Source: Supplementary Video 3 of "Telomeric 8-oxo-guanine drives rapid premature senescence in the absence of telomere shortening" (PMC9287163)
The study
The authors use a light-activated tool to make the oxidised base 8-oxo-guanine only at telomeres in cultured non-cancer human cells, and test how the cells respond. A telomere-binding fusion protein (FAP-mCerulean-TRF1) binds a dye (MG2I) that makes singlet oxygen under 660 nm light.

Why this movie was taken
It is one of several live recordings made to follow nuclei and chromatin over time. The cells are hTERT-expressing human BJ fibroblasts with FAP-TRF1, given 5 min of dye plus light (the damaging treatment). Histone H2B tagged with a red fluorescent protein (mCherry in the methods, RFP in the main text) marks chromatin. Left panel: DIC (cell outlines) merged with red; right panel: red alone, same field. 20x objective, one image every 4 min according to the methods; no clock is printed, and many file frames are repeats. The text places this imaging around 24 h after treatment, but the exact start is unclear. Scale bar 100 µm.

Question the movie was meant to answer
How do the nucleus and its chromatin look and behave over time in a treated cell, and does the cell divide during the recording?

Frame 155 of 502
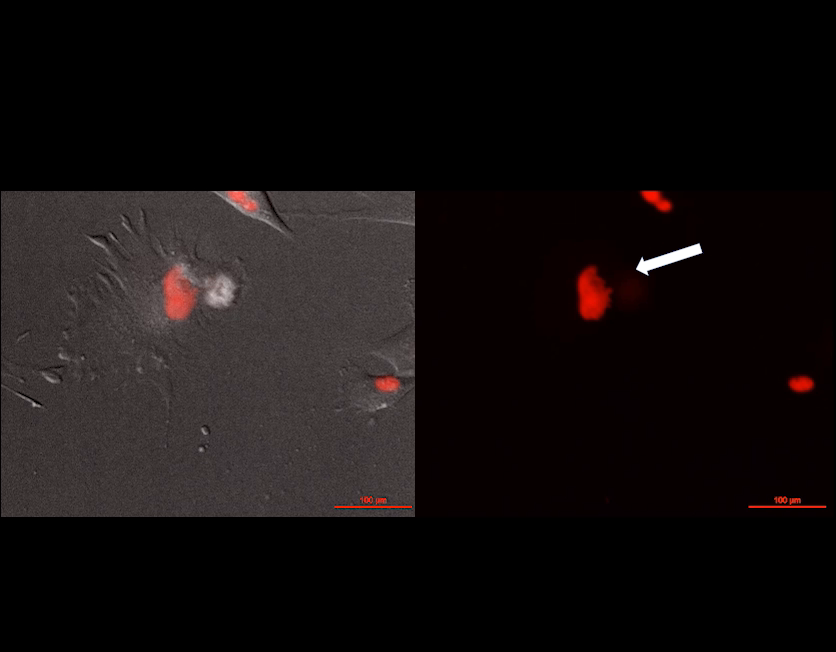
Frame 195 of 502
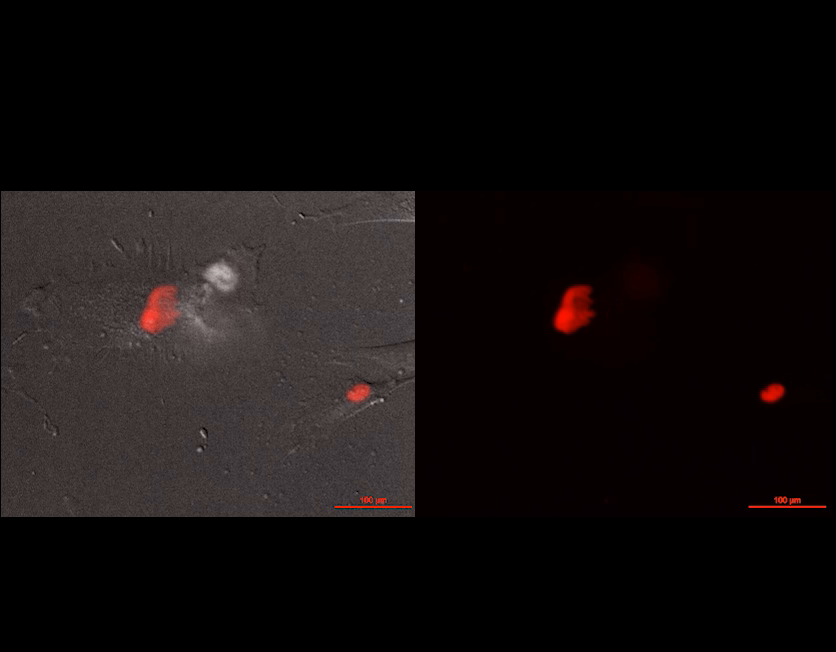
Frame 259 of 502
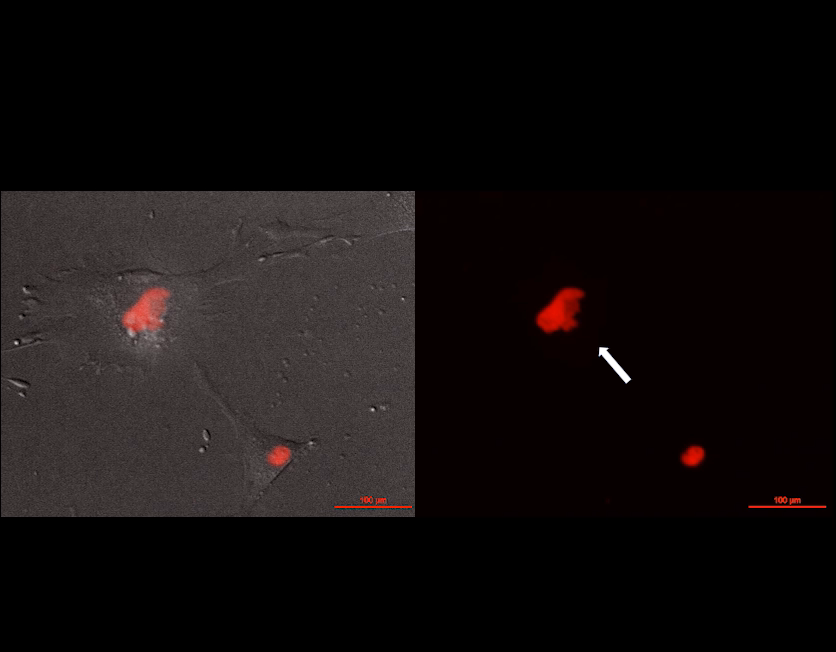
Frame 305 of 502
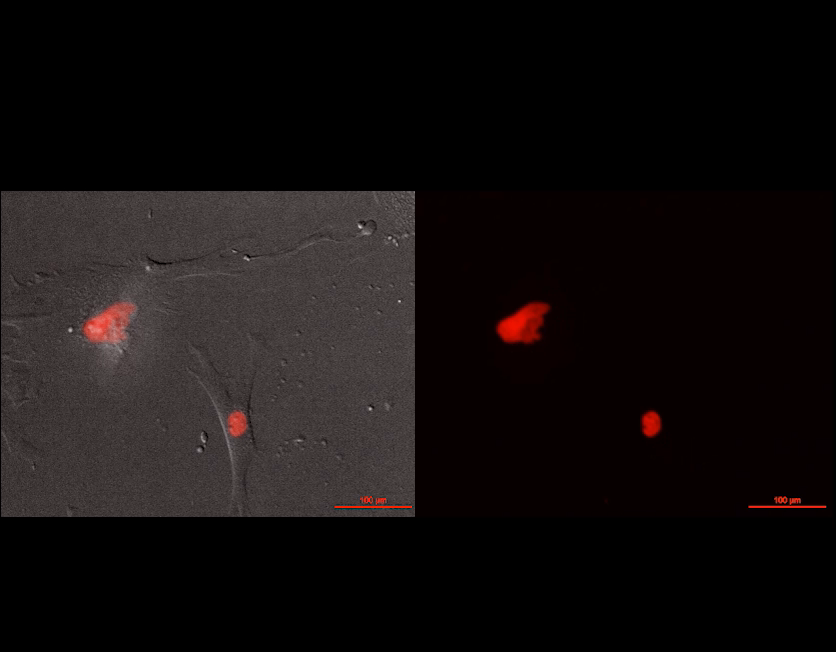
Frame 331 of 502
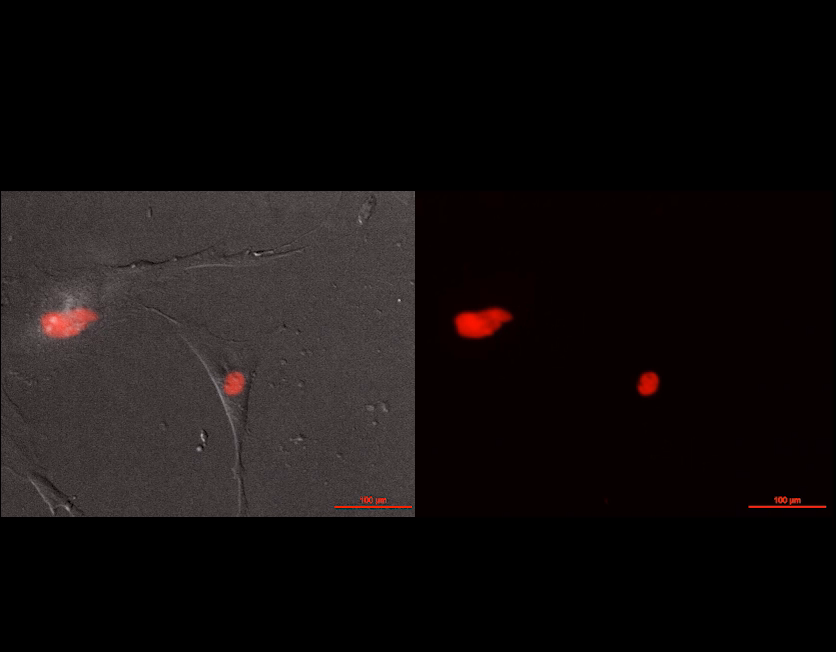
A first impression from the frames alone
A beaded finger of chromatin extends from an interphase nucleus and folds back without mitosis. Seen: a short spur at 229 has become by 243 a chain of small H2B-positive beads, set off from the nucleus by a dark gap. By 258-259 the gap is gone and a blunt lobe remains at that site. No chromosome condensation or cell rounding precedes it. Established: micronuclei usually form after mis-segregation in mitosis, while cytoplasmic chromatin fragments in senescent cells can bud from interphase nuclei. Inference: this may be an incomplete or reversible form of such budding. Reversal within about 10 images would mean a fixed-cell count of buds or micronuclei could include transient, still-connected structures. Alternatives are the edge of a folded or perforated nucleus seen in projection, or a notch opened by organelles. Necks too thin to resolve could be absent, so brief detachment and re-contact cannot be excluded.

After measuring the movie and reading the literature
A moving cleft briefly splits a nucleus's edge
In one non-dividing cell that the authors show as an example of the nucleus shedding DNA, a strip of the nuclear edge was set apart by a moving cleft and rejoined within about 45 minutes, with no separate fragment seen; what drove the cleft is untested.

Untested first: the recordings are single-plane, carry only H2B and DIC, and show treated cells only. They cannot show what drives the event or link it to telomere damage.

The first reader saw something real, in one nucleus, once. In Supplementary Video 3 a short spur at frame 229 becomes, by 239-241, a beaded H2B-positive strip separated from the nuclear body by a dark gap; by 256-259 the gap is gone. The gap measure rises from a median of 27 to 140 pixels, the largest in 201 unique images. Blurring the best image does not reproduce the closure, and sharp images before and after lack the gap. The nucleus is not saturated and there is no condensation or rounding.

The order of events differs from the description. The strip does not fold back on its base. The gap opens to the right, closes at its mouth leaving a faint hole, then opens downward where the strip was rooted; its direction turns from -5 to -92 degrees. That is a cleft moving through the nuclear margin. Strip and nucleus stay one object at low thresholds, and no separate H2B-positive body appears in any image.

Video 4, the authors' other blebbing example, behaves alike: a notch enters one side, becomes a hole and exits at the other. So 2 of 2 blebbing movies, one nucleus each, show this; 11 cleanly tracked other nuclei do not reach it (gap/area at most 0.044, against 0.112 and 0.075). Two more tracks in Video 1 give high readings that I attribute to the scale bar. Video 4's small side bleb persists and is not seen to separate.

In both events bright DIC granules cross the nucleus in step with the cleft, suggesting passing indentation. But the general test went against it: over whole movies granules do not predict the gap, dark-spot depth even has the opposite sign in Video 3, and larger bright episodes come without a cleft. I give indentation 45%, a folded nucleus in projection 30%, reversible budding 22%.

The paper arrows this event and cites the two movies for blebbing forming micronuclei, noting it was difficult to quantify. Passages read mention neither reversal nor a travelling cleft. Its fixed-cell counts and mitosis data do not rest on these movies. Only this is weakened: in the two posted movies, no fragment was seen to leave the arrowed nuclei. The nearest opened paper describes stalked interphase buds with lamina breaks, not a cleft that passes and closes.

Decisive test: fast z-stacks with lamin, microtubule and lysosome markers, in treated and untreated cells of matched nuclear size.

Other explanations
1. Edge of a folded or lobed nucleus changing in projection, no granule role: 30%. For: the margin is serrated from about 151, the nucleus rotates and shows other dark pits (314, 381, 426-439), and the granule correlation is null. Against: the isolated peak and hole-to-exit sequence. A single plane cannot exclude it.
2. Reversible or incomplete interphase budding (first reader; authors say nuclear blebbing): 22%. For: treated cell, no mitosis, beaded chromatin; the paper reports more micronuclei and less lamin B1. Against: no separate fragment in 201 images; attachment appears to move from base to tip. Video 4's persistent side bleb may be real blebbing.
3. Brief true severing and re-contact: 2%. Beads separate only at thresholds of 105 and above.
4. Focus, saturation, compression or repeated frames: 1%.

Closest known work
Nearest opened: PMC3206950 (passages), time-lapse of interphase nuclear budding in COLO 320DM cells with thin chromatin stalks, lamin B1 breaks and cytoplasmic blebs. Same: interphase chromatin protrusion still joined to the nucleus, live. Different: here the strip is set off by a moving cleft, rejoins, and no cytoplasmic bleb is seen. PMC2851613 (opened, passages): HeLa H2B-GFP time-lapse, nuclear buds from bridges or in interphase under hydroxyurea; no travelling cleft in passages read. PMC8774169 (opened, passages): 3D EM of radiation-senescent fibroblasts with blebs, detached fragments, and 200-600 nm tunnels, some crossing the nucleus; static and far narrower. PMC9287163 (opened): same movie, called blebbing. PMC11666244, PMC12669966, PMC7290758: search abstracts only. What is left as new: the base-to-tip order and reversal in this event and its repeat in Video 4. Nuclear indentation and transient shape change are a known kind of event (general knowledge); eight title/abstract searches found no close live description, which is limited evidence.

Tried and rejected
Rejected: defocus, saturation and repeated frames as causes; a detached fragment (none seen in 201 or 73 images). Came out against my reading: whole-movie correlations of DIC-bright area with gap and with dark-spot depth. Not specific: DIC texture in the gap, already raised at 229. Incomplete: other nuclei as controls are smaller or differently shaped and all treated; two Video 1 tracks are probably contaminated by the scale bar. Misplaced crops in checks were replaced.

